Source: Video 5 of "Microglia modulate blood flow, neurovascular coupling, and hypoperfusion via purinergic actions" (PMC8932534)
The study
The authors ask whether microglia, the brain's resident immune cells, take part in controlling blood flow in the brain. One tool is a mouse line, MicroDREADD Dq, in which tamoxifen switches on the designer receptor hM3Dq in microglia, so that the cells can be stimulated with a synthetic agonist such as Compound 21 (C21).

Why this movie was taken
It is part of the characterisation of this tool in culture. Primary microglia from newborn MicroDREADD Dq mouse brains, expressing the receptor (Dq+), sit on poly-L-lysine-coated glass and are filmed before and after 1 µM C21. Single panel, phase contrast (Zeiss Axiovert 200M), no fluorescent marker: grey levels show cell outlines and internal texture, and bright halos are an optical effect. The caption gives 2 frames per min for 60 min and a field of 150 × 107 µm. Scale bar 10 µm. A clock is printed at lower right; the label "1uM C21" marks the treatment.

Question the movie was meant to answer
Do the shape and the movement of the cell edges and processes differ before and after C21, and if so, how and how soon?

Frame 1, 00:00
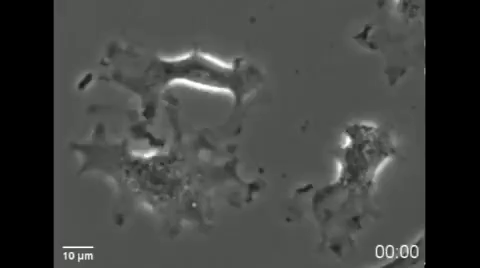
These are primary microglia, the brain's resident macrophages, spread on poly-L-lysine, to which their membranes stick by charge. Such cells normally probe their surroundings continuously: actin polymerisation pushes out thin lamellae and processes, adhesions hold them down, and myosin-driven contraction pulls them back. These cells also carry hM3Dq, a receptor engineered to ignore acetylcholine and answer C21. In other cells it couples through Gq to phospholipase C, releasing stored calcium via IP3 and activating protein kinase C, both of which can reshape actin and adhesion. The experiment asks whether that signal alone changes how the edges move.

No C21 label is present, so this is the resting state. The microglia are well spread and irregular. One has a smooth, arched body, thick enough to give strong halos along its sides, and broad thin sheets at its ends. The cell below it and the one to the right have granular centres, probably packed with vesicles and phagocytic material, surrounded by flat, ragged lamellae. Concave margins between pointed tips, clearest in the star-shaped extension, suggest membrane under tension between anchored points. Cell boundaries are uncertain where neighbours meet, and a single frame cannot show which edges are advancing or withdrawing; that baseline must come next.

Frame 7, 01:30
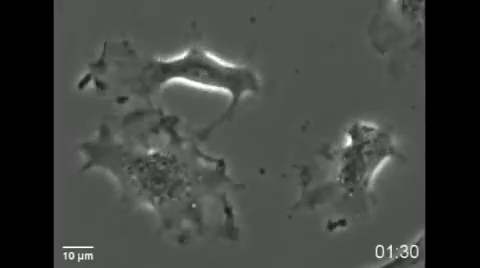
Before any C21, these microglia are already remodelling their edges within tens of seconds while their cell bodies stay almost still. The right-hand cell withdraws the far end of its lower lamella by several micrometres while spreading a new thin sheet along its flank; the halo there fades, consistent with a steep side flattening. The large granular cell pulls back a pointed tip and the arms of its star-shaped extension, yet pushes membrane up toward the arched cell. That neighbour's broad end sheet gathers in, and a slender process becomes distinct below it.

Short dark bands appear, shift and vanish along the thin margins. These are probably ruffles, where actin-driven membrane fails to stick, lifts and folds into thicker ridges. Advance and retreat within one cell suggest that protrusion and contraction are controlled locally. The star's concave margin survives the retreat of its tips, fitting membrane held under tension. This vigorous baseline means motion alone cannot later be credited to hM3Dq.

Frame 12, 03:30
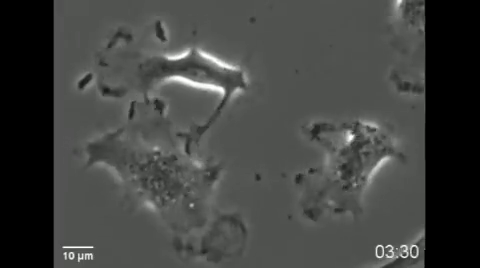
Still without C21, the microglia swap protrusions and retractions between sites, and the arched cell begins to look polarised. Its end sheet, which had gathered in, reopens as a rounded fan rimmed with dark ruffles, while its opposite end nudges outward, then shortens by about 4 µm within a minute. Probably branched actin, driven by Rac and Arp2/3, dominates at the fan, and myosin contraction at the shrinking end. Its slender process extends toward the granular cell and forks at that cell's margin; phase contrast cannot show whether the membranes touch.

The granular cell loses the pointed tip on its flank but, after first extending a low sheet nearby, forms a round lamella with a curled dark rim. This resembles a circular ruffle, which in other macrophages can close into a macropinosome; no closure is visible here. The right-hand cell advances and then withdraws part of its lower lamella while pushing out a new ruffled arm from its upper body. The resting state therefore already includes branching and large ruffles.

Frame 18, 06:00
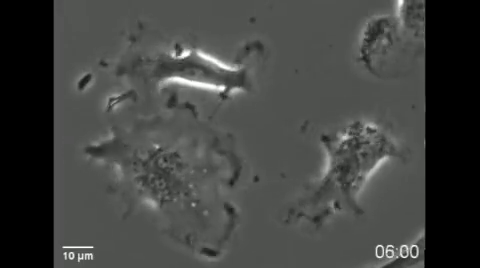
Still before C21, the microglia show that their protrusions are temporary and their polarity is easily reset. The arched cell reels in its slender process from over 20 µm to under 10 µm within a minute, leaving a dark knob and a fine thread toward the granular cell. This fits loss of adhesion at the tip followed by myosin-driven recoil, with the thread probably a retraction fibre. Its shortened end meanwhile sprouts a thin, ruffled fan as the opposite fan breaks up, so the polarity I suggested earlier was at most transient.

The granular cell does not visibly close its circular ruffle; the ring opens into a broad lamella that fills the concave flank. More bright vesicles appear near its granules, possibly macropinosomes, though uptake cannot be traced. The right-hand cell retracts its upper arm and draws its lower lamella into a ruffled extension, while the neighbour at the field edge advances a rounded lobe about 10 µm between 04:30 and 06:00.

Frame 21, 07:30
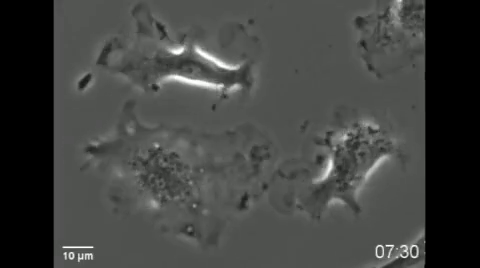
Still before C21, the granular and right-hand microglia extend thin membrane toward each other while the granular and arched cells draw apart. The granular cell's facing lamella breaks into shifting ruffles, then spreads about 10 µm outward. As its edge reaches a small particle between 06:30 and 07:00, the particle shifts about 4 µm outward and stays visible, so the cell pushed it without evident uptake. The right-hand cell first shortens its ruffled extension, then sends out a smooth, rounded sheet that advances about 6 µm in the last 30 seconds. Such speed suggests a burst of actin assembly at the edge, though a flattened bleb driven by internal pressure could look similar.

Between the other two cells the ruffles shrink back, leaving a clear gap and a smooth concave margin on the granular cell, probably tension between anchored points. The arched cell's thread shortens further, supporting a retraction fibre, while both its ends extend sheets, so it still has no single front.

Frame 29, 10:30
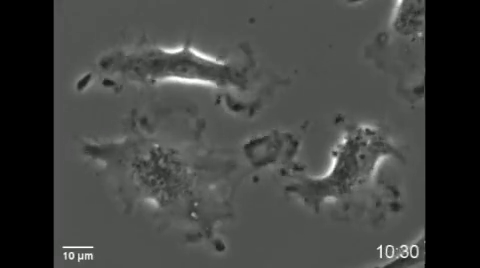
Still without C21, the right-hand microglia reverses its main protrusion after nearing its granular neighbour. Its facing sheet folds into dark ruffles by 08:30 and has largely collapsed by 09:30, leaving a long concave margin, while a new ruffled lamella spreads from the opposite flank. This resembles contact inhibition of locomotion, known in other migratory cells, but contact cannot be confirmed and chance switching remains possible.

The granular cell's margin also draws back, yet its corner keeps a compact ruffle that opens into a ring over 10 µm wide. This is probably a circular ruffle maintained by local actin assembly; no closure or uptake is visible. The nearby particle returns about 4 µm inward by 08:30, so it probably adhered to the membrane rather than simply being pushed.

The granular cell refills its gap toward the arched cell with thin membrane. The arched cell narrows at one end and spreads ruffles from the other, regaining some polarity.

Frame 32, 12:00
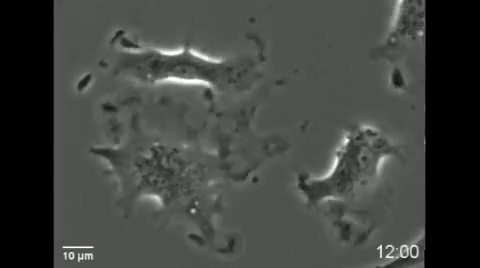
Still without C21, the granular microglia turns its second large ruffle back into spread membrane. The ring is open on one side by 11:00, then broadens and flattens as thin lamella fills the space toward the arched cell, leaving only a faint small ring at the outer edge. As with the first ring, no closure is visible, so these structures may serve spreading more than uptake. The two cells' lamellae now meet or overlap, though phase contrast cannot show which lies on top or whether they adhere.

The arched cell loses its brief polarity again: its narrow end sprouts a fan by 11:00 that folds into dark ruffles by 12:00. The right-hand cell pulls its facing tip back by several micrometres into a compact knob while ruffles sweep around its opposite fan, continuing its turn away from the granular cell. The lobe of the field-edge cell curls and collapses to a narrow neck and dark patch, probably folded membrane left as adhesions release and myosin contracts.

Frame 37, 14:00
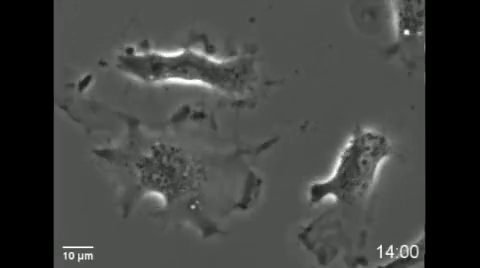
Still without C21, the microglia keep exchanging old protrusions for new ones, and the granular cell now spreads in two directions while letting go of its arched neighbour. It pushes a thin, rounded lamella outward by roughly 15 µm along its far side, and the meeting membranes draw apart, leaving a gap, so any contact was brief. Toward the right-hand cell, its old ring collapses into a spike while a new bulge, rimmed by a thick ruffle, reaches the small particle by 14:00. No uptake is visible.

The right-hand cell is becoming more clearly polarised. Its knob, briefly fringed with short spikes that are probably retraction fibres, rounds up and draws back about 4 µm, while its opposite fan advances, as expected if actomyosin contracts one side and actin assembly drives the other.

The arched cell sprouts ruffles along a previously smooth flank. The field-edge cell shrinks its collapsed lobe and, within a minute, unrolls a round sheet elsewhere, again showing local control.

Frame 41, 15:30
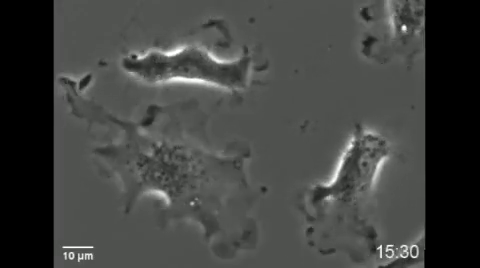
Still with no C21 label, the granular microglia drags the small particle outward, releases it and moves its protrusive activity elsewhere. Its ruffled margin overruns the particle by 14:30 and holds it at a pointed corner at 15:00, about 3 µm farther out than before. By 15:30 the membrane has fallen back by several micrometres and the particle stays at its new place, so the cell gripped or pushed it but did not take it up. The cell shortens its nearby spike, pushes rounded lobes from its lower corner, and narrows its far lamella into an arm whose ruffled tip nears another dark particle. It also spreads thin membrane back toward the arched cell.

The arched cell draws in its end sheet, leaving a straight, steep edge, probably through contraction. Its flank ruffle becomes a lamella reaching about 12 µm from the body by 15:00, then folds back.

The right-hand cell spreads membrane into the notch beside its knob, slightly blurring its polarity. The field-edge cell's round sheet curls up as a neighbouring lobe extends, so protrusions last only a minute or two.

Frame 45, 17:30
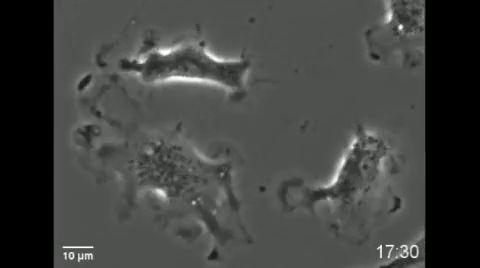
Still with no C21 label, the right-hand microglia resumes protrusion toward its granular neighbour. Its knob lengthens into a stalk, and by 17:30 a ruffled loop almost 10 µm across opens at the tip, probably from renewed local actin assembly. This weakens my contact-inhibition reading: the turn away was reversible, though no new contact is visible. It also sends out ruffles from the opposite flank, where the fading halo suggests flattening, so it now has two fronts.

The granular cell's far arm reaches the elongated particle by 16:00, then crumples back into dark folds by 17:00, leaving the particle in place: another encounter without uptake. Its lower lobes collapse within 30 seconds into narrow arms around a concave margin, as expected if adhesions hold the tips while membrane between them retracts. It clears membrane from the arched cell's middle but spreads a lacy sheet toward that cell's end.

The arched cell pinches this end into a thin neck while ruffles shift along its flank.

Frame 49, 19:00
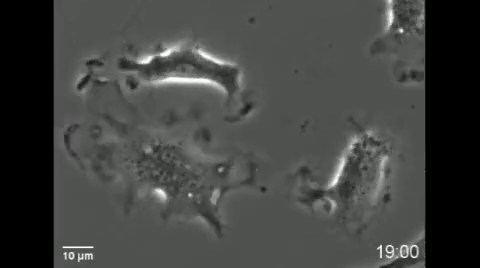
Still with no C21 label, the microglia refill gaps and reverse their newest fronts, so no cell keeps a direction for long. The granular cell turns its taut shoulder into a ruffle-rimmed sheet by 18:30, and by 19:00 a pointed corner nears or touches the small particle, which stays put. Its lower arms shorten and converge into one spike, fitting release at their tips and contraction of the membrane between them. On its far side, the crumpled arm unrolls into a curved lamella: the folds were reusable membrane. Blurred ruffles spread toward the arched cell, perhaps lifted off the glass.

The arched cell draws in one corner by about 3 µm while a fan beside it advances roughly 8 µm, placing contraction and protrusion side by side.

The right-hand cell's loop opens further at 18:00, then collapses by 19:00, without visible contact. Its opposite flank regains a halo, so flattening there reversed too. A rounded structure forms at the stalk's base; it could be a closing ruffle or merely membrane around a gap.

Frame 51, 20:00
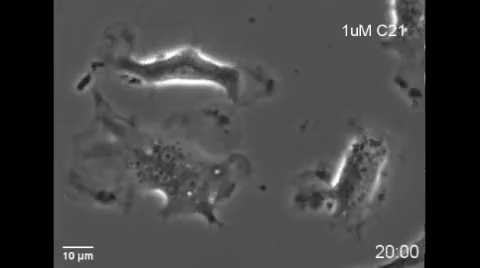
C21 is now present: its label first appears at 19:30, so these microglia have had at most about a minute of exposure and still behave much as at rest. In other cells, Gq can raise calcium within seconds, but mixing takes time and calcium is invisible here.

The arched cell swings its fan around its end and flattens it into a sheet about 10 µm long, while its opposite end opens a thin looped sheet by 20:00. The right-hand cell unfolds its collapsed stalk tip into a rounded lamella with dark folds; the ring at its base shrinks, which fits a closing ruffle or merely a narrowing gap. The granular cell spreads toward the arched cell but withdraws its corner from the small particle, again without uptake, and shortens its lower spike by about 3 µm.

Several cells opening sheets together could be an early hM3Dq effect, but each movement falls within the baseline range, so coincidence remains as likely.

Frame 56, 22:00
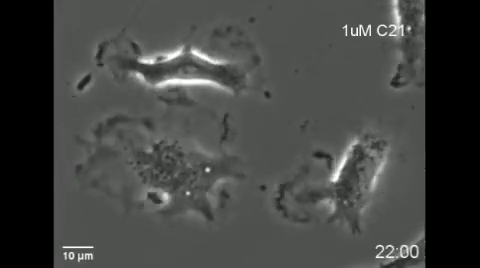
About 0.5 to 2.5 minutes after the C21 label appears, the microglia go on building ruffled fans at their resting pace, so no hM3Dq effect on the edges can yet be told from baseline. By 21:00 the arched cell has opened rounded sheets at both ends, each with a nearly continuous dark rim; by 22:00 these rims have broken into patches. The right-hand cell loses the ring at its stalk's base without a traceable vesicle and fans its tip out, advancing the edge about 4 µm and gaining a scalloped rim. The granular cell splits its sheet toward the arched cell into two lobes, then draws one back, and pushes a ruffle into its smooth concave bay.

Several cells do this together, but together they hold no more dark ruffle, and gain and lose no more edge every 30 seconds, than in the first 19 minutes. In a companion recording of calcium-dye-loaded MicroDREADD Dq microglia, calcium rises within about 15 seconds of C21 and falls to a plateau within a minute. If these cells respond alike, which is a guess, that spike has passed while they still ruffle normally. Protein kinase C activators drive macropinocytosis in macrophages (PMC4310286), but no burst of ruffling stands out here.

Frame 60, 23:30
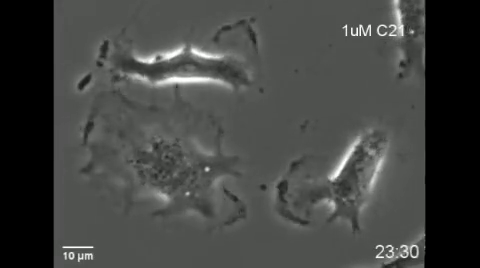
About 2.5 to 4 minutes after the C21 label, the microglia abruptly begin to slow their edges, the first clear departure from baseline. They exchange membrane at the resting rate until 22:30. In the next 30 seconds, advance across the field drops to about a third of its resting rate while retraction continues almost as before, so new protrusion seems to fail first. All four cells slow together.

The right-hand cell turns the fold beside its stalk into a lobe by 23:00 that merges with the main fan, giving one almost continuous rim whose outer edge barely advances. The granular cell converts its bay ruffle into a pointed sheet, and the arched cell reassembles its broken rim into an angular border. These rims look long and thick partly because folds now persist from frame to frame instead of being replaced. Meanwhile the granular cell's other lobe shrinks to a thin strand, and the field-edge cell's ruffle to dark spots.

A shared onset in cells lying apart fits an agent in the bath. In other cells, M3 receptors drive phospholipase C strongly enough to lower membrane PIP2 (PMC10761818), which could starve sheet-forming actin assembly, but no signal is visible here and this movie has no vehicle control.

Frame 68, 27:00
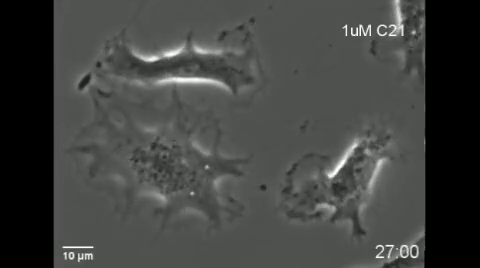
About 4 to 7.5 minutes after the C21 label, the microglia nearly halt their edges. Retraction slows about a minute after advance did, and by 25:00 both run at roughly a quarter of their resting rates. The cells do not shrink: the area they cover is about the same at 27:00 as at 23:30. So protrusion and withdrawal are both held back, and a burst of myosin contraction alone does not explain it.

Within these stalled outlines, thick ruffles dissolve and thickness is redistributed. The granular cell's two long ruffles fade by 25:00; haloed bays then deepen between pointed arms, although faint, thin membrane still spans several of them. The right-hand cell's rim thins into a beaded line as dark spots, vesicles or ruffle fragments, fill the fan. Its flanking halos shorten as its far end breaks into ruffles and fine spikes, suggesting flattening. The arched cell flattens at one end and lengthens a spike from its back. These two cells keep their fans' outlines for over three minutes, longer than most baseline protrusions.

The field-edge cell still extends a ruffled lobe, so protrusion is reduced, not abolished. Weak Rac- and Arp2/3-driven assembly together with slower adhesion turnover would fit, but is a guess.

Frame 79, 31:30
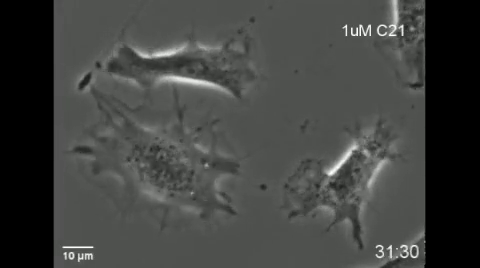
About 7.5 to 12 minutes after the C21 label, the microglia stay nearly still at their edges and lose thin membrane only slowly. Advance runs at roughly a sixth and retraction at a quarter of resting rates, so the small imbalance trims the covered area by only a few per cent.

The granular cell keeps thin straight arms toward the arched cell while part of the veil between them clears, leaving concave edges strung between the arms. Its arms facing the right-hand cell shorten by about 3 µm, and one leaves a fine thread whose far end stays put, probably a retraction fibre still stuck to the glass. Its far tip condenses into a dark club by 30:00. The arched cell steadily draws in its flattened end to a blunt, dark stump, reversing the flattening I noted. The right-hand cell shrinks its fan into a smaller, granular pad, yet lengthens its lower stalk by about 4 µm and grows spikier at its far end.

Spikes therefore appear partly because sheets withdraw around anchored lines. Reduced membrane PIP2, or calcium acting on actin and adhesion, could hold both processes down. The field-edge cell still advances a sheet to a thick, dark edge, so the response is uneven.

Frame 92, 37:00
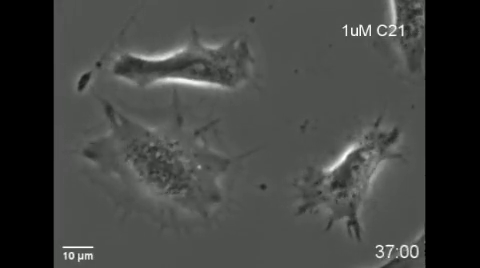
About 12 to 17.5 minutes after the C21 label, the microglia keep creeping inward, and no broad new sheets appear. Edge movement remains at a quarter to a third of its resting rate, and the covered area falls by about a further 5 per cent, still within the range seen before C21.

The granular cell shortens its paired arms near the arched cell's end by about 5 µm and draws in its blunt arms facing the right-hand cell. It does not bare the glass everywhere: a very thin skirt edged with short spikes lies along its lower margin and spans bays between the former arms. The needle beyond one retreating arm becomes more distinct, but its far end does not advance, supporting a retraction fibre and not a growing process. The arched cell retracts both ends by roughly 2 to 3 µm. The right-hand cell shrinks its fan by a similar amount and leaves its lower stalk as separate prongs. The field-edge cell loses its dark-rimmed sheet by 34:00.

These withdrawals take minutes, whereas baseline edges could move as far in 30 seconds, and no cell body rounds up. That favours weakened actin assembly and slow adhesion release over strong contraction. Without a vehicle control it cannot be assigned firmly to hM3Dq.

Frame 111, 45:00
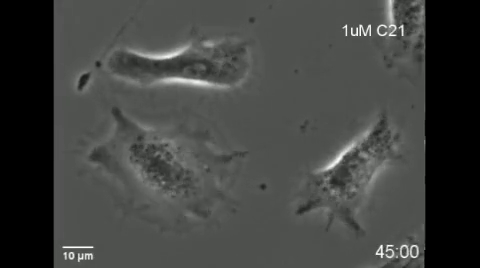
About 17.5 to 25.5 minutes after the C21 label, the microglia trade many slender spikes for fewer, thicker arms and smoother margins, while their edges still move at only about a fifth to a quarter of the resting rate. The covered area levels off, so withdrawal has nearly stopped without protrusion recovering.

The granular cell merges its paired arms into one stout arm, drawing the tip back about 6 µm. It loses the straight process facing the arched cell by 40:30, and bends a neighbouring arm into a hook that fades into flat membrane. Bundled actin probably disassembles as adhesions let go. Its granules pack into a sharper oval, leaving a clearer, thin periphery.

The right-hand cell fuses lower prongs into a broader arm and narrows its far end; its lengthening halo fits a steeper flank, reversing the flattening I noted earlier. The arched cell rounds both ends, reopening its stump by about 2 µm.

The field-edge cell spreads a new lobe by 40:30, so sheet formation is reduced and uneven but not lost. Smoothing at this slow pace is a change of shape; it is not a return of the baseline's rapid exchange.

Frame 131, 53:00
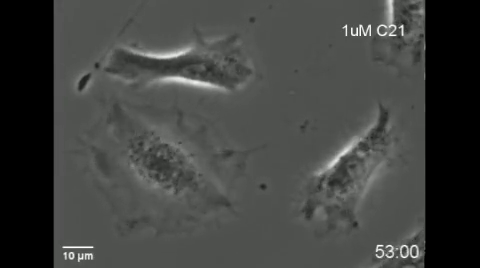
About 25.5 to 33.5 minutes after the C21 label appeared, the microglia begin spreading thin membrane again, but slowly. The covered area regains only a few per cent, and edge movement stays near a quarter of its resting rate, so the cells recover some shape without recovering their speed.

The granular cell leads gradually: its two club-tipped arms fade into flat sheet from about 49:00, and lamella fills the bays between them and the lower margin, so it becomes broad and low. The fine thread facing the right-hand cell keeps the same far end and shows more clearly as the dark process behind it draws back, again as expected of a retraction fibre.

The others change mostly after 50:00. The right-hand cell joins its lower prongs with ruffled membrane while stretching its far end into a horn. The arched cell trades its rounded ends for pointed, ruffled ones, and the field-edge cell unrolls a lobe.

With C21 still labelled as present, replenished PIP2 could let some sheet-forming assembly resume. Receptor desensitisation is less certain, because the parent M3 receptor is reported to desensitise slowly (PMC10761818). The earlier rounded, smooth ends were therefore temporary, but the slowing was not.

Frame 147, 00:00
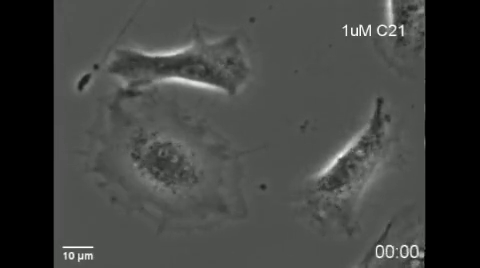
About 33.5 to 40.5 minutes after the C21 label (the clock has wrapped round to 00:00 at 60 minutes), the microglia continue to respread slowly, yet their edges still move at only about a quarter of the resting rate. Shape partly recovers; motility does not.

The granular cell leads: by 56:30 its arms facing the right-hand cell have sunk into a nearly continuous thin skirt, while a fine thread stays put beyond the edge, probably still attached to the glass. At 59:00 a dark ruffle rises in the thin membrane beside its corner arm and moves a few micrometres in 30 seconds to the arched cell's margin by 59:30, so brisk local protrusion is still possible. Phase contrast cannot show which of the two cells made it, or whether they touch.

Recovery of shape differs between cells. The field-edge cell spreads a lobe about 6 µm, and the arched cell replaces one pointed tip with a broader sheet. The right-hand cell flattens its lower prongs into a pad, but its horn forks, then thins to a club.

Thus edges kept their resting pace for about three minutes, then slowed about fourfold by 5.5 minutes and stayed slow to the end, with a small, partly reversed loss of area. No vehicle control appears here.

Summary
Microglia shape their edges by balancing local actin-driven protrusion and adhesion against contraction. From 00:00 to 19:00, without C21, these cells spread ruffled sheets, folded them and drew them back, often within one or two minutes, while their bodies moved little. No cell kept a single front for long. After the C21 label appeared at 19:30, they continued at this pace until 22:30. Advance then dropped within 30 seconds, retraction about a minute later, and by 25:00 both ran at roughly a quarter of their resting rates in cells that lay apart. They stayed there to the end. Ruffles faded, and by 27:00 the granular cell had pointed arms separated by haloed bays. Slow withdrawal then trimmed the covered area by about a tenth by 45:00, as spikes gave way to fewer, thicker arms. From about 49:00 thin sheets slowly respread, most clearly in the granular cell, without a return of speed. Gq signalling could hold down actin assembly and adhesion turnover through calcium, protein kinase C, Rho or PIP2, but phase contrast shows none of these.

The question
Yes for movement, more modestly for shape. Edge turnover (area gained plus lost per 30 seconds) is unchanged for about 3 minutes after the label, falls between 22:30 and 25:00, and remains about fourfold below baseline at 60:00. Ruffling does not rise above baseline first. Shape changes follow: faded ruffles and spiky, bayed margins by 7.5 minutes, a small loss of area, then partial respreading after about 30 minutes. Loss of area stays within the baseline range; loss of speed does not. The abrupt, shared onset points to C21. A companion recording of MicroDREADD Dq microglia agrees: overall edge movement falls, by about a third, 2 to 3 minutes after C21, following a calcium spike within about 15 seconds. Few cells and the lack of a vehicle or receptor-negative control leave a handling effect possible. Distances follow the printed scale bar, which disagrees with the stated field by about a fifth.

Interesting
Speed and shape part company: after 49:00 the cells respread while edge movement stays low. Sheets may be rebuilt slowly while the machinery for rapid ruffling remains off. The difference is clear, its cause is not; follow Rac activity, PIP2 and edge speed after C21 washout. In the companion recording a second C21 dose 20 minutes later gives a much smaller calcium rise, so the calcium response can fade while movement stays low.

Advance fails before retraction: at 23:00 protrusion has dropped to about a third while withdrawal continues for about a minute. This suggests that sheet assembly is the first target. Moderate confidence, since it rests on two or three frames; film actin and adhesion markers every second or two around C21 addition, with vehicle controls.

Granule packing: the granular cell's scattered granules form a compact oval by 45:00 and remain so at 60:00. Vesicles may have moved inward, or the periphery may simply have flattened. Redistribution is fairly certain, its cause is not; track labelled lysosomes with and without nocodazole, measuring cell height.

